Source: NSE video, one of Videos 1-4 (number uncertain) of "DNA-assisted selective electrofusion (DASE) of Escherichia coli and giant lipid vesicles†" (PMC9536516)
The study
The authors mix giant spheroplasts (E. coli HST08 stripped of outer membrane and cell wall, then enlarged in penicillin G) with synthetic giant lipid vesicles made of DOPC, and test ways of merging them with electric fields, with or without membrane-anchored DNA.

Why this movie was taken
It is an example of the standard method, non-selective electrofusion (NSE), without DNA. An AC field (1.9 MHz, 4 V RMS) gathers the objects; a DC pulse (50 µs, 600 V/mm) is then given, in the paper's related image sequences at or just after 0 s. Red: FM4-64, spheroplast cytoplasmic membrane. Blue: SYTO41, spheroplast nucleoid (DNA). Green: TopFluor cholesterol, vesicle membrane. Single merged panel, spinning disk confocal; 19 frames, about 0.34 s apart, clock 0.00 to 6.12 s. Scale bar 5 µm.

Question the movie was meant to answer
What happens to the membranes and DNA of neighbouring spheroplasts and vesicles around a DC pulse, and when?

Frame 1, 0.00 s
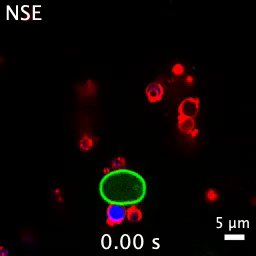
The system pairs living-derived and synthetic compartments: *E. coli* giant spheroplasts, bounded only by their cytoplasmic membrane (FM4-64) around DNA (SYTO41), and a cell-sized DOPC vesicle (TopFluor cholesterol) with no genome. Bilayers in contact do not normally merge, because hydration and bending barriers keep them apart. The AC field polarises the bodies and draws them together; the DC pulse should then charge the membranes until they porate, and pores in two apposed bilayers can reseal as one. Nothing in this method specifies partners, so fusion, leakage or lysis could strike any body.

At 0.00 s the vesicle, about 11 by 9 µm, is intact and still separate from its neighbours. Two spheroplasts press against one broad side and smaller bodies sit at the opposite side, as expected from AC gathering. Its oval shape probably reflects field stress, though contacts or the pulse itself could contribute. The dyes remain largely segregated, so no membrane or content mixing is evident.

The spheroplasts vary: one touching the vesicle is almost filled with SYTO41 signal, suggesting abundant or very accessible DNA, whereas others label weakly. Another, farther off, encloses an FM4-64-lined compartment, probably an internal vacuole. A separate spheroplast pair already adheres, membrane to membrane. Whether the pulse has just fired cannot be told from this frame.

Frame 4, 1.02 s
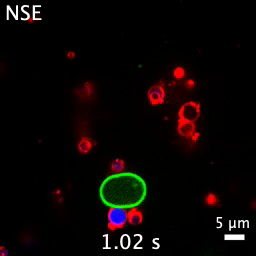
The membranes stay separate through this first second: the spheroplasts and vesicle remain in contact but do not visibly merge. The two spheroplasts against the vesicle's broad side keep their FM4-64 outlines, and the SYTO41-filled one keeps its DNA signal confined, with no sign of lysis or of DNA entering the vesicle. The adhering spheroplast pair also keeps its partition. All bodies drift together by just under 1 µm, so flow or stage movement, rather than mutual attraction, carries them.

The vesicle stays oval with only slight changes in contour. In other DOPC vesicles, deformation by a microsecond pulse usually relaxes within a fraction of a second, so continuing AC stress or slack membrane is the likelier cause. The small body beside the vesicle fades gradually without visibly adding FM4-64 to the vesicle rim; it probably left the focal plane, though fusion of so little membrane could go undetected. Either the pulse has not come, or it has not yet produced visible fusion.

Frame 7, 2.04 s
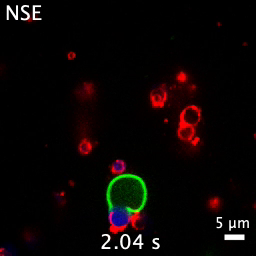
The vesicle and the SYTO41-filled spheroplast fuse between 1.70 and 2.04 s: where two membranes met, an opening about 4 µm wide now joins their interiors, with the vesicle's TopFluor-labelled wall running down to the spheroplast's flanks. So abrupt a change, after 1.70 s of stable contact, puts the DC pulse most likely in this interval, rather than at clock zero. The pulse itself is not seen, but in a companion recording with the same clock the DNA dye YOYO-1 enters vesicles across the whole field in this same interval. Pores in the apposed bilayers probably joined, and membrane tension then widened the neck within one frame interval, leaving the vesicle rounder.

Membrane mixing is only beginning: FM4-64 still outlines the spheroplast's flanks and its far side, where a thick cap was already present before fusion. SYTO41 signal dims and spreads into the neck, consistent with DNA or freed dye entering the vesicle, though a focus shift could contribute.

The neighbouring spheroplast loses part of its outline while faint SYTO41 haze appears outside, suggesting rupture and leakage. The vacuole-bearing spheroplast, touching no vesicle, loses about two-thirds of its SYTO41 signal at once, so it has probably been porated too. The DNA-filled one on the vesicle's opposite side is still whole. The distant pair keeps its partition, so contact alone does not guarantee fusion.

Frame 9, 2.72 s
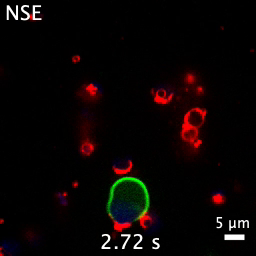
The fused body is becoming a single compartment: the narrow joint has gone, and the spheroplast's contents now occupy the vesicle's lower part. TopFluor extends down the former spheroplast's flanks, as lateral lipid diffusion would do over several micrometres in 0.7 s. The spheroplast's thin FM4-64 outline fades over the same flank, as expected if that membrane thins out into the larger surface; the thick cap at the far end, present before fusion, persists and is probably folded membrane or an adherent remnant. SYTO41 signal widens from about 5 to 7 µm and its peak falls to about a quarter of its value before fusion, yet it remains graded. Free dye should even out faster, so slowly expanding DNA in crowded cytoplasm is likelier.

Other spheroplasts rupture in turn. The DNA-filled one beyond the vesicle's opposite side, whole at 2.04 s, has opened into a wide cup and lost most SYTO41 signal by 2.38 s; the vacuole-bearing one, already depleted, now gapes, keeping its vacuole. At 2.72 s fresh SYTO41 haze appears beside two blurred spheroplasts farther off. Pores may therefore take a fraction of a second to grow into open breaches, although focus shifts could alter the out-of-focus cases. The cup and vacuole-bearing bodies gape the same way, suggesting field-directed poration at one pole, with pores that enlarged rather than resealed. The ruptured neighbour curls into a smaller ring; TopFluor/FM4-64 overlap at its contact could mean lipid mixing or mere apposition. The distant pair remains partitioned.

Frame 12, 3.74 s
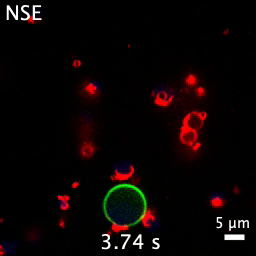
The fused body completes its merger of shape: the shoulder left by the two partners disappears by 3.40 s, giving a near-perfect sphere about 11 µm across that is unchanged at 3.74 s. The neck opened within one frame, whereas this rounding took more than a second, probably because weak membrane tension had to move viscous spheroplast cytoplasm. The sphere's volume is close to that of spheroplast plus vesicle, if the vesicle was flattened along the line of contact. With the continuous TopFluor outline, this suggests that the bilayer resealed without great loss of contents.

Inside, the sharp front between spheroplast contents and vesicle lumen blurs as SYTO41 signal spreads toward the vesicle-derived pole and dims, still richest near its origin. The mean signal is now about one-sixteenth of that in the original spheroplast, roughly what dilution into the larger sphere predicts, so major dye loss need not be invoked, though the displayed intensities allow only a rough comparison.

TopFluor now lines the base as well, at about a third of its strength at the vesicle-derived pole, so lipid has crossed the whole former spheroplast. The compact FM4-64 cap lies against the outside of this rim. It therefore looks like material attached to the hybrid rather than bacterial membrane still waiting to blend; the spheroplast's thin outline has largely faded.

The ruptured spheroplasts stay open, showing no resealing more than a second later. The ring beside the vesicle remains attached but separate, and the distant pair keeps its partition.

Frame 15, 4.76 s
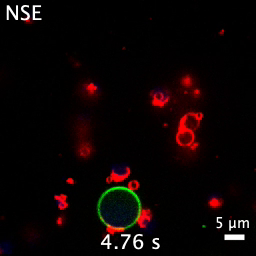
The fused body has finished changing shape and now mixes, faster in its membrane than in its interior. It stays a sphere about 11 µm across with an unbroken rim, which supports a resealed membrane. In that rim TopFluor keeps flowing toward the base: the vesicle-derived pole is still brighter, but its lead over the base falls from about threefold to twofold in this second. That pace fits ordinary lipid diffusion in a fluid bilayer, about 5 µm²/s in other giant vesicles (PMC8188222), so one continuous membrane probably joins the two ends. FM4-64 stays in the basal cap, with small overlapping patches nearby.

SYTO41 signal has stopped dimming. It eases a little farther toward the vesicle-derived pole yet remains graded, as expected if DNA spreads slowly through viscous cytoplasm.

A small FM4-64-bounded body, about 3 µm wide, comes into focus and by 4.76 s touches the sphere's upper flank. Drift or residual AC attraction probably brings it there. Both outlines stay distinct, with no visible dye transfer, consistent with membranes that no longer fuse readily once pores close, although this contact is brief.

The ruptured spheroplasts remain open, and the distant pair stays partitioned as everything drifts together.

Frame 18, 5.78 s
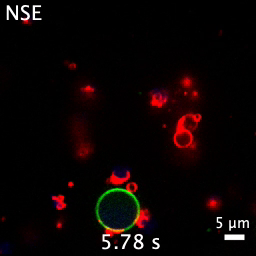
The fused body has settled into a stable hybrid compartment: its sphere stays about 11 µm across with an unbroken rim, so no slow collapse or second fusion follows. SYTO41 signal remains faint and richer toward the former spheroplast end more than 3 s after the opening formed. That favours large DNA held up in crowded cytoplasm, although dye bound to other contents could look similar.

The membrane goes on evening out: TopFluor at the vesicle-derived pole now exceeds that at the base by only about 1.6 times, down from about twofold a second earlier. Vesicle lipid is thus mixing into the former bacterial surface while the interior gradient barely moves. FM4-64/TopFluor overlap persists at the basal cap and beside the ruptured neighbour, and a small FM4-64 spot sits on the opposite lower flank. With lipid passing freely beneath them, these are probably adhering fragments or folded membrane, though protein-rich domains within the bilayer remain possible.

The small FM4-64-bounded body has now touched the sphere for about a second without visible dye transfer, strengthening the case that contact alone is insufficient. The cup-shaped spheroplast stays open yet keeps weak SYTO41 signal at its mouth, so some DNA probably remains entangled or membrane-attached. The distant pair stays partitioned.

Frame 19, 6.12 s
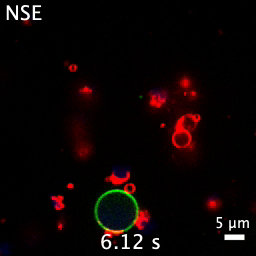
The hybrid compartment holds steady: over this last 0.34 s the sphere, its SYTO41 gradient and its FM4-64 patches do not visibly change, while TopFluor remains only about 1.5 times stronger at the vesicle-derived pole than at the base. The small FM4-64-bounded body keeps its place on the rim as both drift together, so it adheres without detectable fusion. An intact outline suggests a resealed bilayer, but cannot exclude small leaks.

SYTO41 signal lingers at the cup's mouth and beside the ruptured neighbour more than 3 s after they opened. Long DNA probably stays tangled or tethered to membrane, whereas small solutes would have dispersed.

Taken together, one spheroplast and the vesicle joined between 1.70 and 2.04 s and rounded up by about 3.4 s; their lipids then mixed almost throughout, while the SYTO41-labelled contents stayed graded. Other spheroplasts ruptured one after another, from the moment of fusion to about 0.7 s later, while the distant pair stayed partitioned. That spread of outcomes fits a non-selective pulse, with contact geometry, orientation and membrane condition probably deciding each fate. The movie does not show whether the transferred contents still function.

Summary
Spheroplasts carry *E. coli* DNA and cytoplasm inside a single bacterial membrane; the vesicle supplies a DNA-free lumen and DOPC bilayer. In electrofusion generally, a pulse porates membranes, and pores in two touching bilayers can join. From 0.00 to 1.70 s, the bodies touched without visible mixing. By 2.04 s the vesicle and its SYTO41-filled partner shared an opening about 4 µm wide. Membrane tension probably widened it and rounded the pair into a sphere about 11 µm across by 3.40 s, slowed by spheroplast cytoplasm. SYTO41 spread and dimmed until about 3.4 s, roughly as dilution into the larger volume predicts, then stayed graded to 6.12 s, as expected if DNA loosens slowly in crowded contents. TopFluor kept spreading over the former spheroplast surface, its pole-to-base ratio falling from about 4.6 at 3.40 s to 1.5 at 6.12 s. The spheroplast's thin FM4-64 outline faded, leaving a basal cap that had been there before fusion.

Other spheroplasts failed in turn: the neighbour lost part of its outline, and the vacuole-bearing one most of its SYTO41 signal, by 2.04 s; the cup opened between 2.04 and 2.38 s; haze appeared beside two more at 2.72 s. None visibly resealed. The distant pair kept its partition, and the small late-arriving body stayed separate. One pulse, probably between 1.70 and 2.04 s, followed by pores growing at different rates, would explain these fates.

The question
The movie answers partly. It clearly shows one fusion: separate membranes through 1.70 s, a shared opening at 2.04 s, TopFluor on the former spheroplast's flanks by 2.72 s, and a continuous sphere from 3.40 s. SYTO41 signal enters the shared lumen from 2.04 s; lipid mixing is well advanced but not quite even at 6.12 s. Frames from 2.04 to 2.72 s show other spheroplasts rupturing and losing SYTO41 signal, so fusion was only one outcome.

The pulse itself is not visible, so the delay from pulse to fusion is unknown. A companion recording with the same clock supports the timing: YOYO-1 enters vesicles field-wide between 1.70 and 2.04 s. One focal plane cannot exclude small leaks, and SYTO41 cannot separate moving DNA from released dye.

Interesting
1. The fused spheroplast opened toward the vesicle, while the cup and vacuole-bearing spheroplasts gaped in that same direction; for the cup, this was away from the vesicle. In the companion YOYO-1 recording, dye also entered on one common side in about nine of ten measured vesicles, so the pulse acts with polarity even on synthetic membranes. Polarity may decide fusion versus lysis, perhaps with resting potential adding to the pulse in spheroplasts. Moderate confidence in the pattern, low in the cause; the ruptured neighbour fits less well. Test: reverse pulse polarity and dissipate membrane potential.

2. The pair that kept its partition shows little SYTO41 signal. These may be leaky ghosts whose membranes charge poorly, or simply unfavourably oriented. Low confidence, with few bodies. Test: score fates against DNA content, membrane permeability and contact angle.

3. Lipid and contents mixed at different rates: the TopFluor contrast decays as for diffusion at roughly 5 µm²/s, the value in other giant vesicles (PMC8188222), while the SYTO41 gradient barely moved after 3.40 s. The FM4-64 cap lies against the outside of the TopFluor rim, so it is probably an adherent remnant or folded membrane rather than unmixed bilayer. Moderate confidence in the difference, low on the cap's identity. Test: photobleach the rim and cap, and label an inner-membrane protein, using z-stacks.

